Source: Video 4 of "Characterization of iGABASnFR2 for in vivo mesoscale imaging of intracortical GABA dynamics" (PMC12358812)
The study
The authors express iGABASnFR2, a fluorescent sensor of extracellular GABA, throughout the brain of C57BL/6 mice by systemic AAV injection, and image the dorsal cortex through the skull under different sensory stimuli, brain states and a drug.

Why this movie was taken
It belongs to the sensory mapping in head-fixed mice under 1% isoflurane. The visual stimulus was a 20-ms LED flash to the right eye; its time in the movie is not stated. Both hemispheres are seen from above, anterior up; the arrow L marks lateral. The white spot on the midline is bregma. Colour shows sensor fluorescence change, probably ΔF/F corrected for blood signal and averaged over 40 trials, from -0.02 (black) through blue, green and yellow to 0.2 (red/white). Clock 0.00 to 7.97 s, about 25 ms per frame. Printed scale bar 2 mm.

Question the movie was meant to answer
Does the cortical GABA signal change around a visual stimulus, and if so where, when and for how long?

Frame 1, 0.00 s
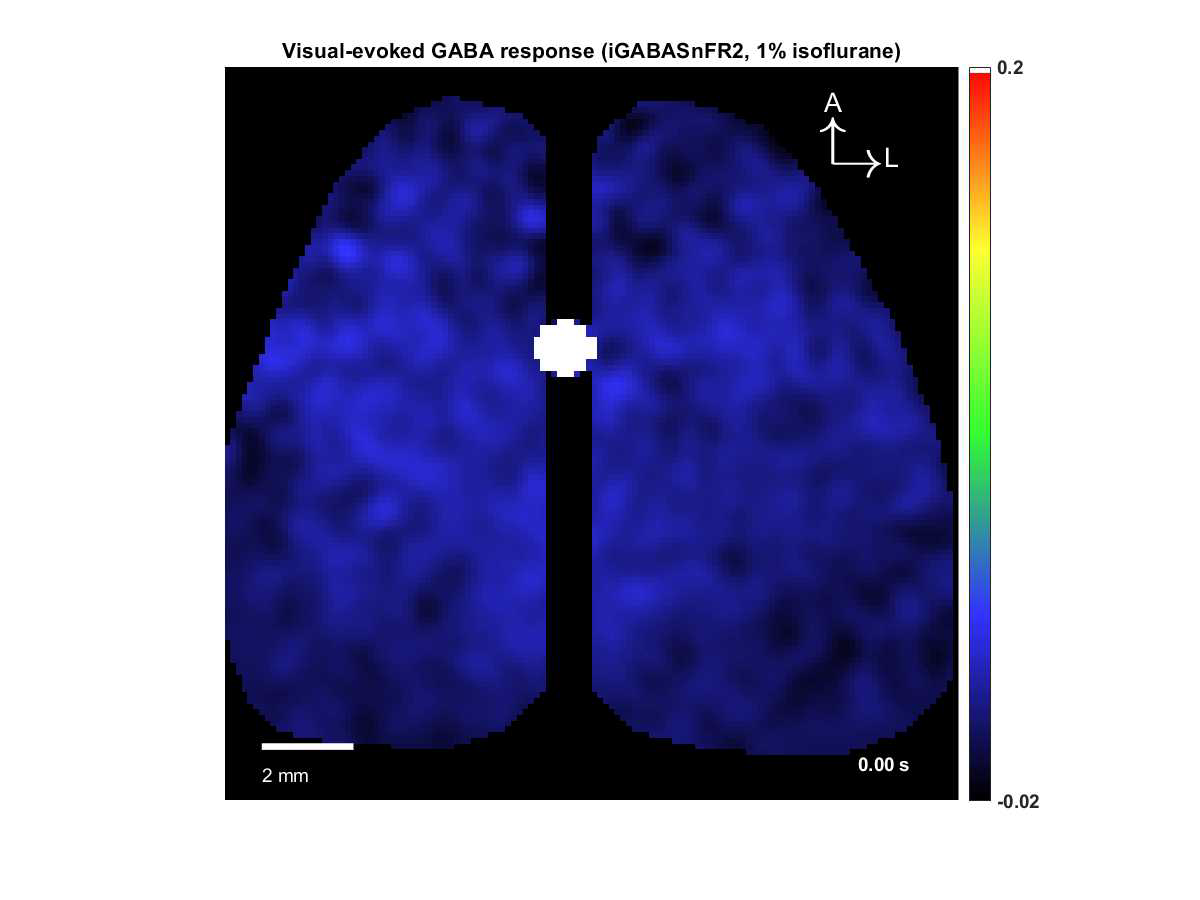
The dorsal cortex of both hemispheres rests near its baseline of extracellular GABA, with no sensory area standing out. iGABASnFR2 reports GABA outside cells, so its signal reflects the balance between release, mainly from local inhibitory interneurons, and removal by diffusion and uptake through GAT transporters on neurons and astrocytes. It does not report interneuron spiking or postsynaptic inhibition directly.

In the mouse, most retinal axons cross to the opposite side, so a flash to the right eye should drive the left thalamus and then the left primary visual cortex, in the posterior part of that hemisphere. Thalamic and local excitatory input there recruits interneurons, notably parvalbumin cells, whose GABA limits and shortens the excitatory response. The experiment asks whether enough GABA escapes to be seen at this scale, and whether it stays in visual areas. Isoflurane lowers arousal and strengthens GABA-A receptor currents, so circuit recruitment may differ from that in the awake state.

Here fluorescence change stays within a few hundredths of zero in both hemispheres. The weak patches match no visual area and probably combine residual spontaneous fluctuation with measurement noise. This looks like a prestimulus state, although the flash time is not given.

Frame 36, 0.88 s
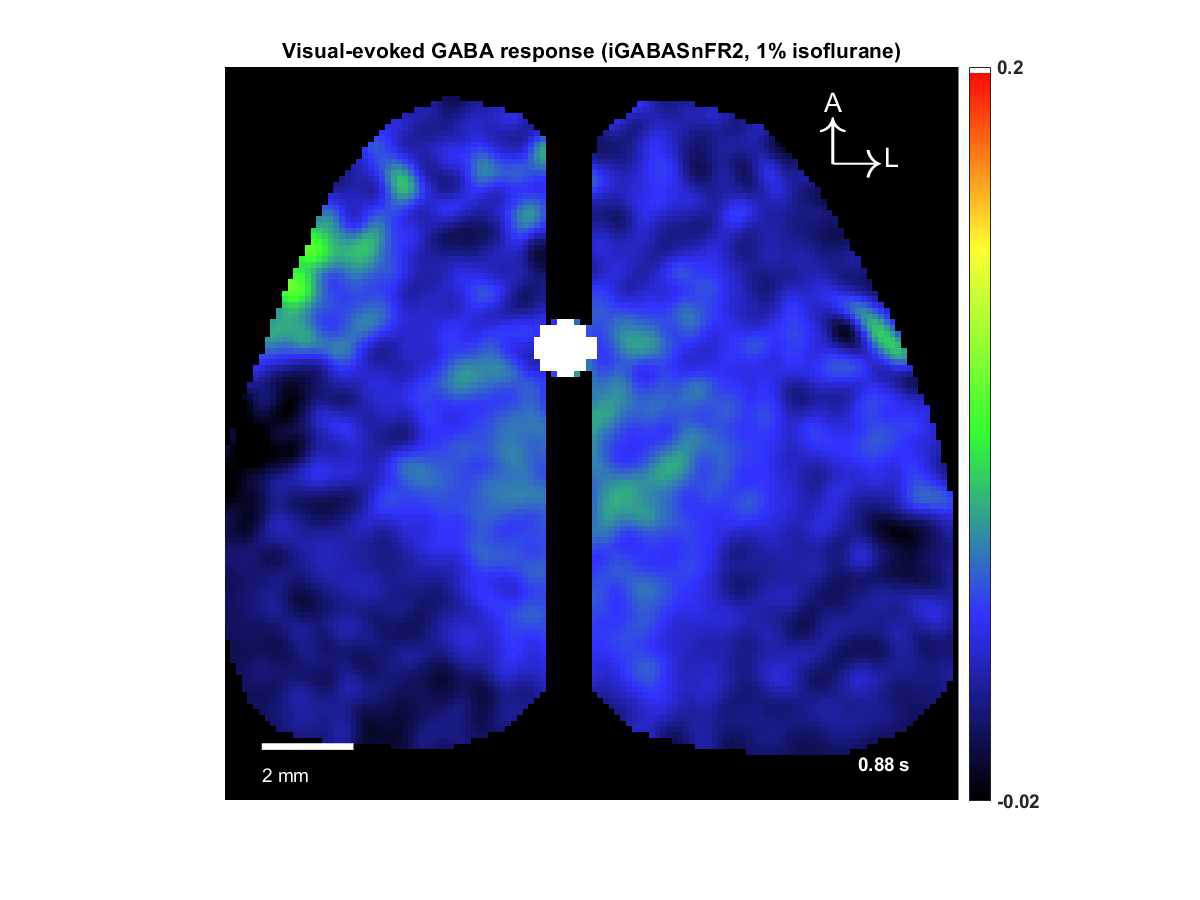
Extracellular GABA is fluctuating across both hemispheres, without a response in the visual areas. By 0.45 s the sensor rises modestly, to roughly 0.05-0.08, over the somatomotor cortex on both sides. It falls back by 0.72 s, then rises again by 0.88 s nearer the midline behind bregma, over medial parietal and probably retrosplenial cortex. Such bilateral waxing and waning suggests shared drive, probably slow up-and-down states under isoflurane that engage interneurons through callosal and thalamic connections. Averaging would weaken activity not locked to the flash but might not erase it; residual blood signal could also contribute.

The posterior visual cortex stays near or below baseline, including the expected left side. The strongest signal, at the left anterolateral margin, persists from 0.15 s and hugs the edge, so imperfect correction there is likelier than focal GABA release. The calm at 0.00 s was therefore not representative of ongoing baseline variability, and the flash time remains unknown.

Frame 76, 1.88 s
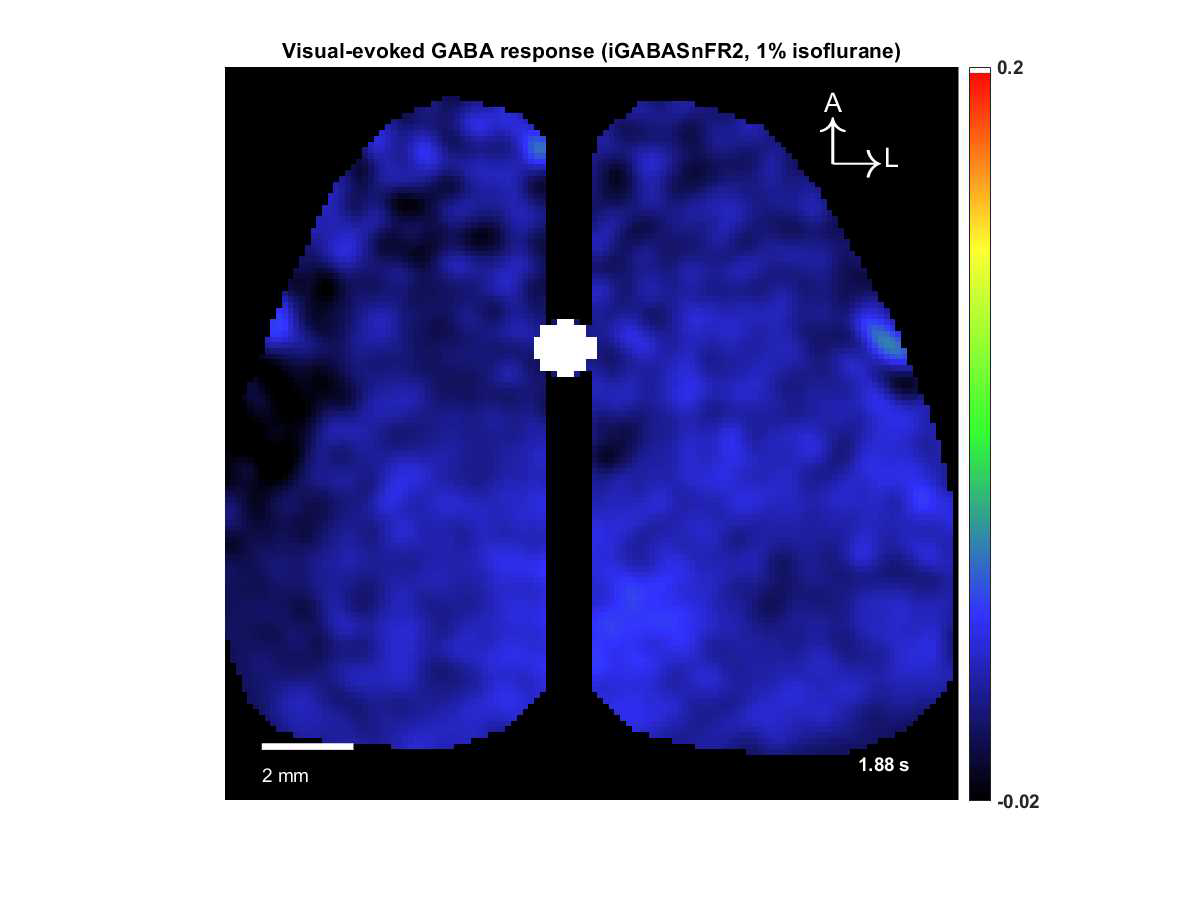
The medial cortex of both hemispheres goes through a surge of extracellular GABA that leaves frontal cortex quickly but drains slowly behind bregma. The rise already under way at 0.88 s reaches roughly 0.07-0.10 by 1.05-1.13 s across medial parietal, probably retrosplenial and medial visual cortex. It is stronger on the right, where it also reaches medial motor cortex around bregma. Frontal and motor cortex is back near baseline by 1.38 s, while posteromedial cortex still holds about half its peak and sinks to about 0.02 only by 1.88 s. A small rise in right lateral, probably somatosensory, cortex near 1.70 s is also gone by then.

This supports a passing bilateral network event, probably interneurons recruited during an up state; in awake mice too, spontaneous bilateral fluctuations are strongest near the midline (PMC6510533). The slow posterior decay could mean continued release or slow clearance, since cortical slices need hundreds of milliseconds to remove accumulated GABA (PMC13735383). The rise is faster than a typical blood-flow response, though residual vascular or breathing signals near the midline remain possible.

Left primary visual cortex neither leads nor dominates, so this does not look like a crossed flash response. The left anterolateral signal also fades, so it is not a fixed edge offset.

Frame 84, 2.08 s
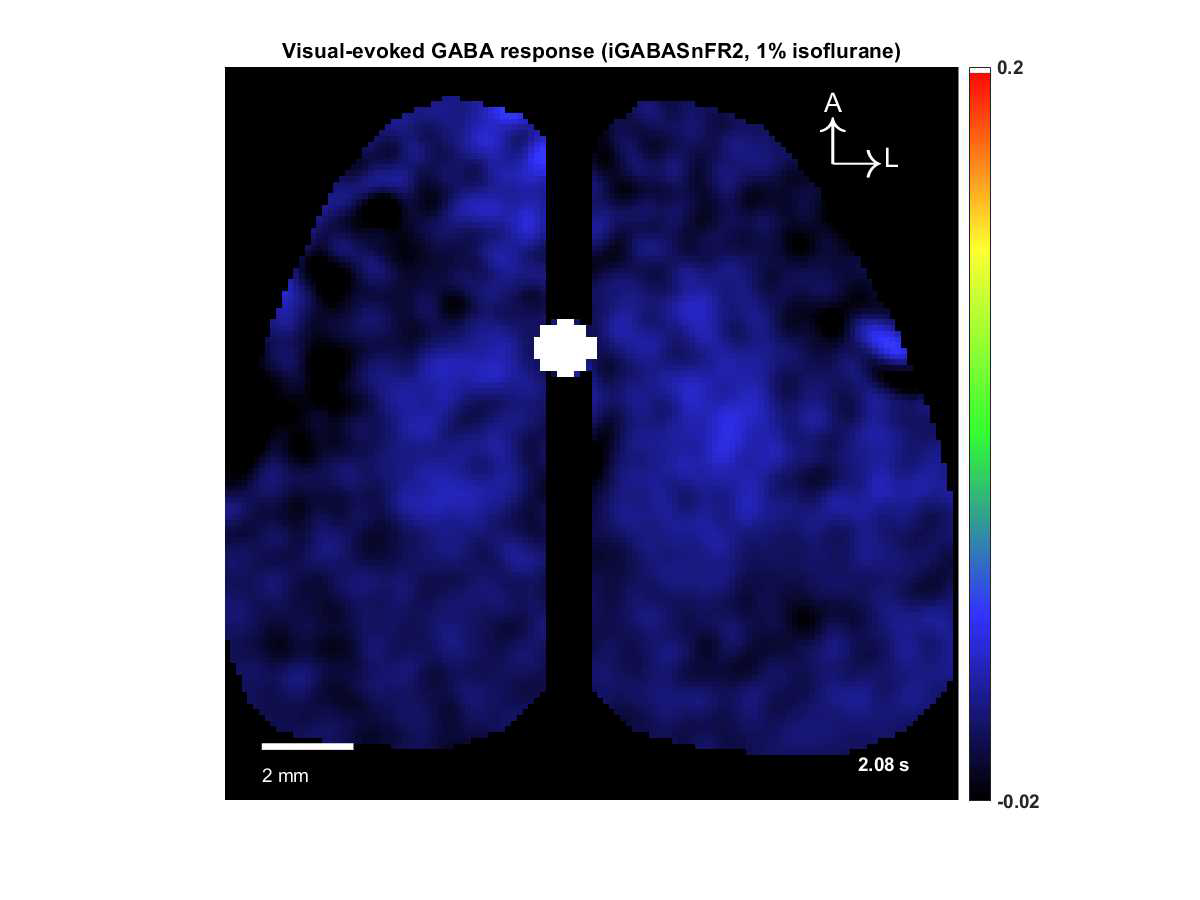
The cortex stays in a low, slowly shifting state of extracellular GABA, and visual cortex shows no response. The slight elevation over right posteromedial cortex, probably retrosplenial and medial visual areas, sinks from about 0.03-0.04 toward baseline. Meanwhile the right parietal or medial somatosensory region behind bregma rises faintly, is clearest near 2.00 s and is already weakening by 2.08 s. A weaker counterpart lies at a similar place on the left.

The gradual change across successive frames suggests a small drift in bilateral network activity more than independent pixel noise, although temporal smoothing could give the same continuity. If it is neural, tonic release from interneurons probably fell posteriorly while uptake continued. At one or two hundredths, residual blood signal could explain it equally well.

Left primary visual cortex dims along with its right counterpart, so nothing here indicates crossed retinal drive. Either the flash has not yet come, or any GABA it released is too little to detect at this scale.

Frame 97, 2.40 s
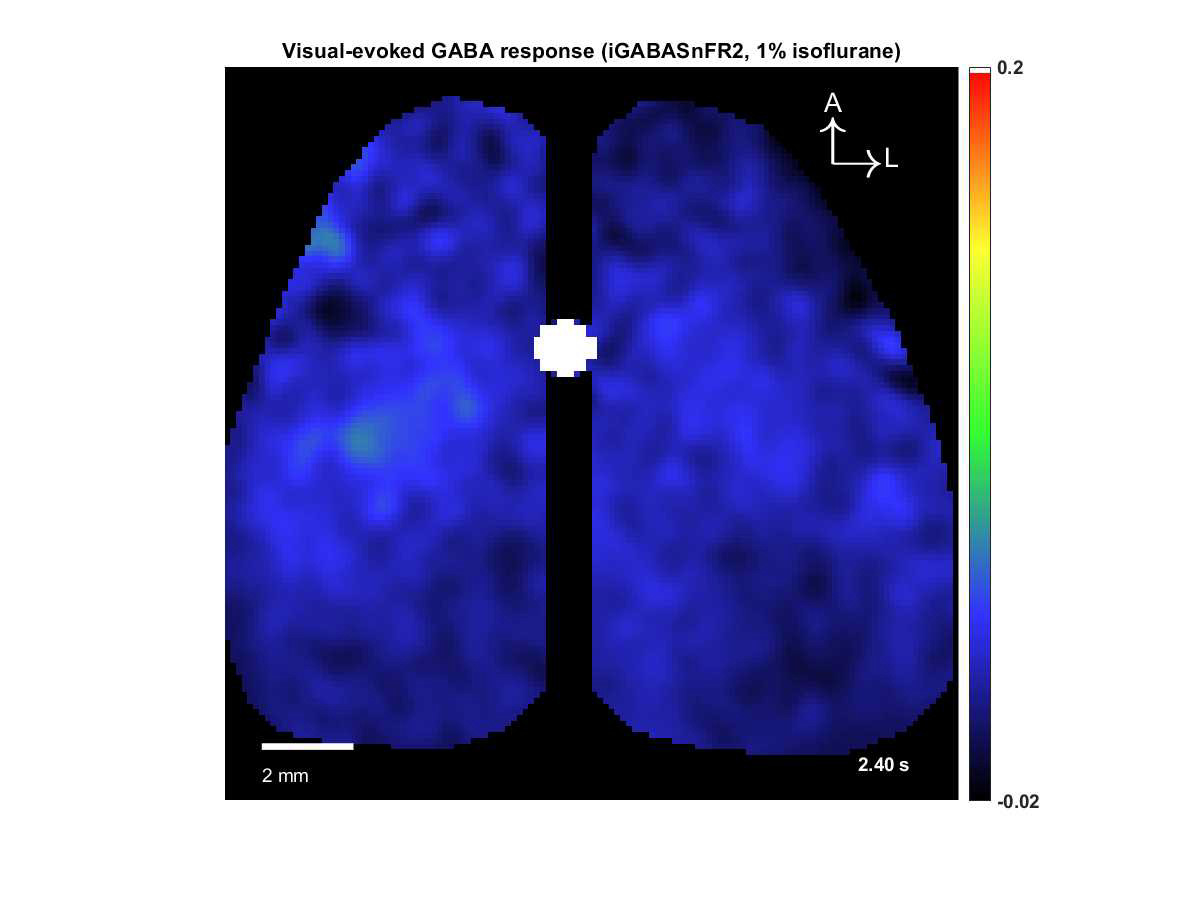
The cortex moves from the low state into a renewed, broad rise in extracellular GABA, which becomes strongest in left somatosensory or adjoining parietal cortex. Posterior cortex first dips, most clearly in right visual cortex near 2.17 s, then recovers through 2.35 s as parietal and medial areas rise on both sides. The left focus builds from 2.30 s and reaches about 0.05-0.06 by 2.40 s, with a weaker rise across right parietal and somatosensory cortex.

A spreading cortical up state could produce this sequence: excitatory neurons recruit local interneurons, and their release temporarily outpaces GAT uptake. The left bias suggests uneven recruitment, although residual blood signal could contribute.

The rise now favours the hemisphere opposite the flashed eye, but its focus lies anterior to primary visual cortex, which shows no matching peak. It therefore fits spontaneous activity at least as well as a visual response. A flash-triggered widespread state change remains possible, since the stimulus time is unknown.

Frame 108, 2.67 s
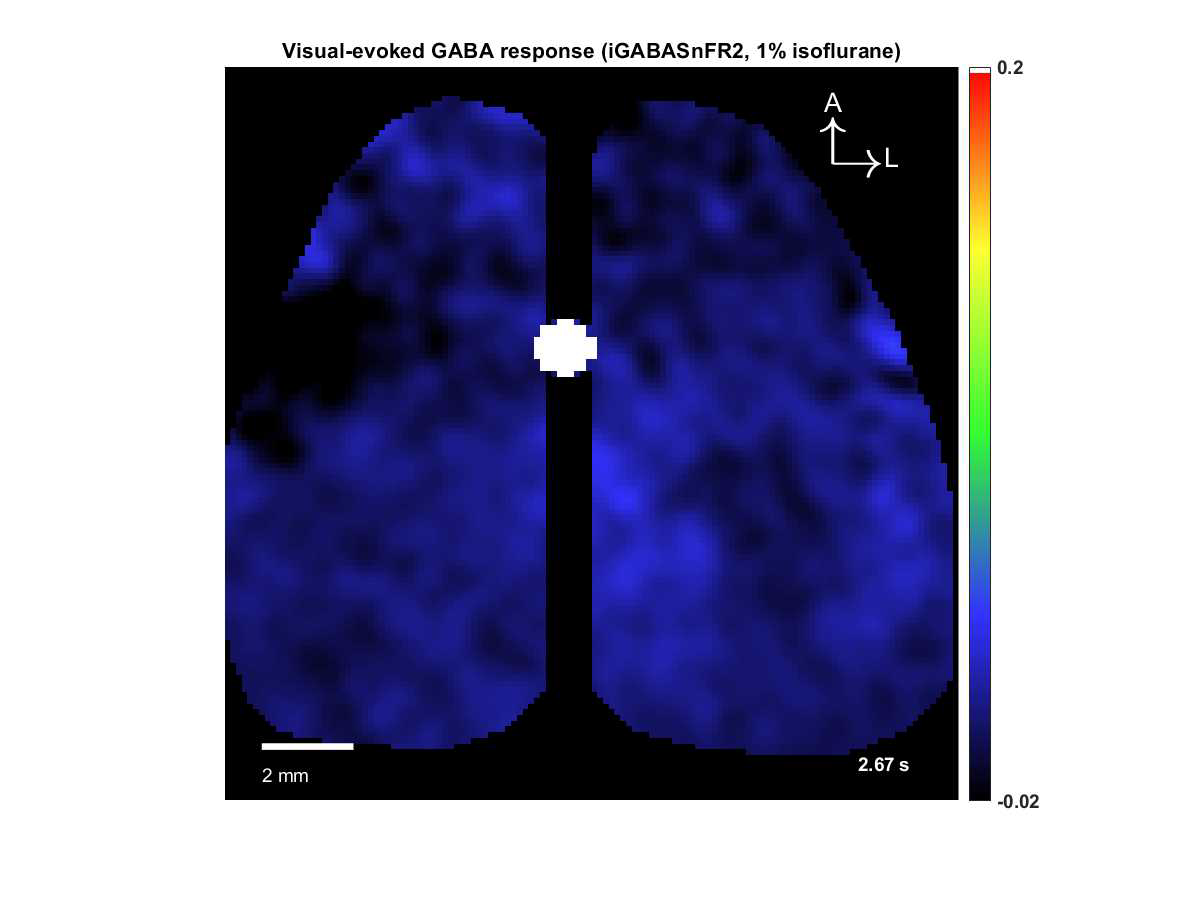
The somatosensory and parietal cortex complete a brief bilateral wave of extracellular GABA, then return close to baseline. The left focus peaks near 2.45 s at roughly 0.06-0.07. The right somatomotor cortex catches up and by 2.50 s is the more widely active side, reaching into lateral somatosensory areas. Both sides fade through 2.58 s, the right more slowly, leaving a faint residue in right medial parietal and probably retrosplenial cortex by 2.67 s.

The left-to-right lag of about 50 ms probably reflects an up state travelling through callosal or thalamocortical connections, though direct callosal conduction is usually faster. As excitation ends, interneuron release would fall and GAT uptake would clear the GABA.

Left anterolateral cortex drops to or below -0.02 after a bright edge signal near 2.45 s. A post-event drop in tonic GABA is possible, but this locality favours imperfect blood or motion correction.

Left primary visual cortex stays low throughout, so the earlier left bias was probably timing within a bilateral event, not crossed visual drive.

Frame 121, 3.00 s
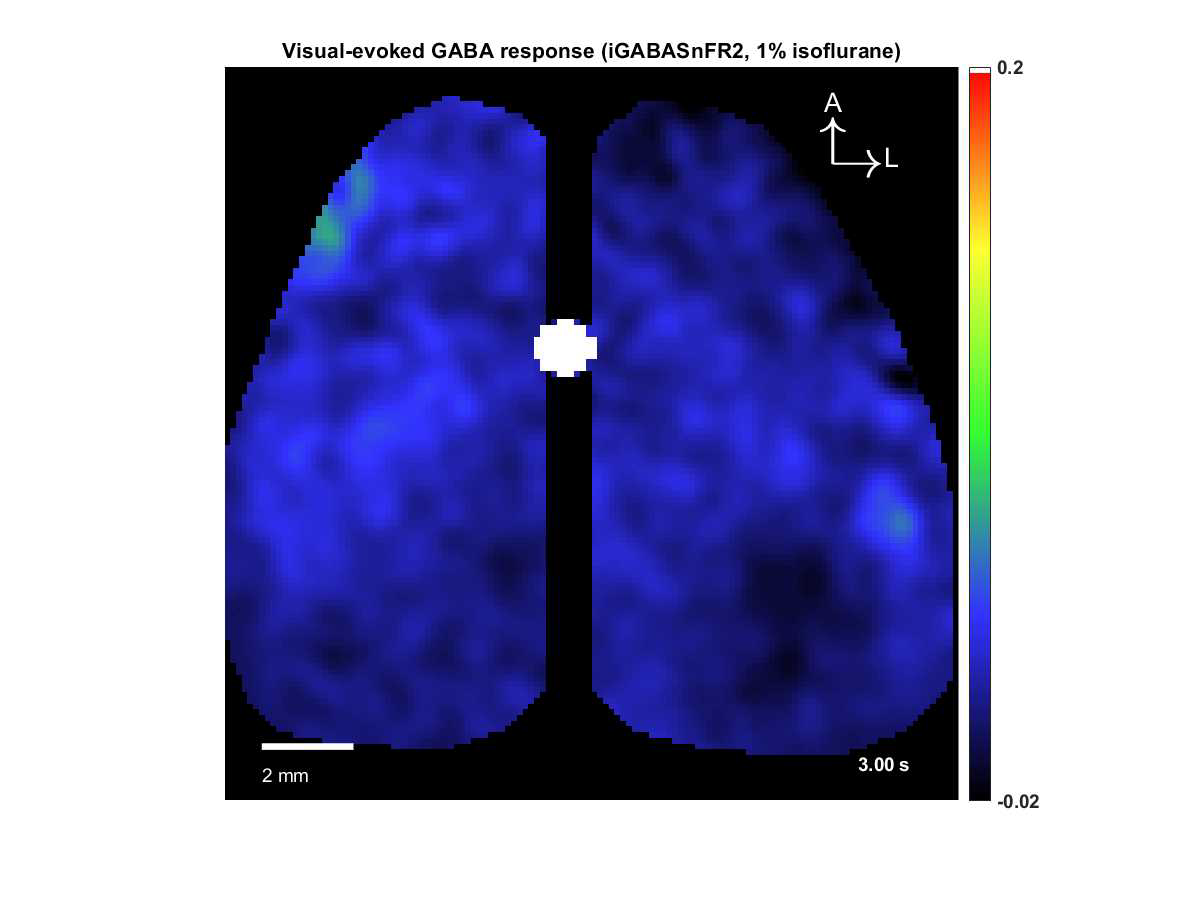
The cortex falls to another low in extracellular GABA, then begins a new bilateral rise centred on somatosensory and parietal areas. Left lateral somatomotor cortex stays at or below -0.02 until about 2.77 s, while the deficit extends weakly into parietal cortex, then recovers by 2.85 s. Right medial parietal cortex rises faintly by 2.90 s, and left somatosensory and parietal cortex follows, reaching about 0.04 by 3.00 s. This repeats the earlier down-then-up pattern, probably because interneuron release falls below uptake in a quiet network state and exceeds it again as excitation returns.

Right posterolateral cortex, probably barrel or adjoining auditory cortex, builds separately from 2.73 s to about 0.05. Its persistence argues against frame noise, but local GABA release and residual vascular signal both remain possible. The left anterolateral edge brightens again, still suspect because it hugs the margin.

Left primary visual cortex stays low, and right visual cortex darkens, so crossed visual drive is still not evident.

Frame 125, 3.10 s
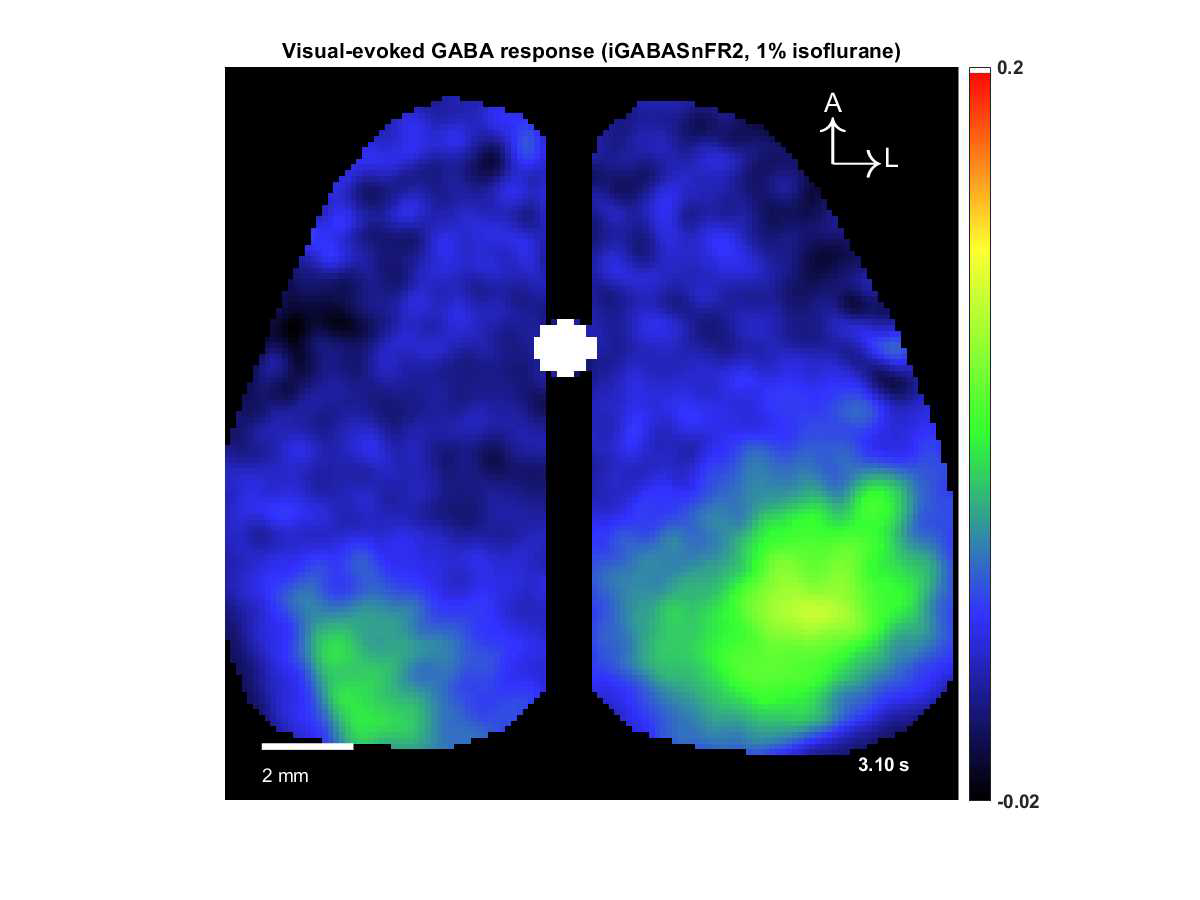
Visual cortex now releases a strong, fast pulse of GABA on both sides, the first change in this movie that matches visual anatomy. Posterior cortex lifts off baseline on both sides together by 3.05 s, then climbs to about 0.13 on the right and 0.09 on the left by 3.10 s. The flash therefore probably came near 3.00 s; the study's whisker and limb recordings start their pulses at the same clock time, within 3.00-3.08 s. Retinal drive through the thalamus would recruit interneurons, including parvalbumin cells, faster than their GABA is cleared. The steep rise is too fast for a blood-flow response, and its restriction to two posterior territories argues against leaked flash light. Its growth over several frames cannot test for leakage, because changes faster than about 5 Hz are smoothed away.

The response probably covers primary and higher visual areas, spreading on the right toward the earlier posterolateral spot. Both sides start within one frame, so a callosal delay cannot be resolved: callosal input, uncrossed retinal axons or light reaching the other eye could each explain the weaker side.

Right dominance contradicts crossed input from the right eye, so the image may be mirrored; my earlier left and right labels, and the tests of crossed drive based on them, are provisional.

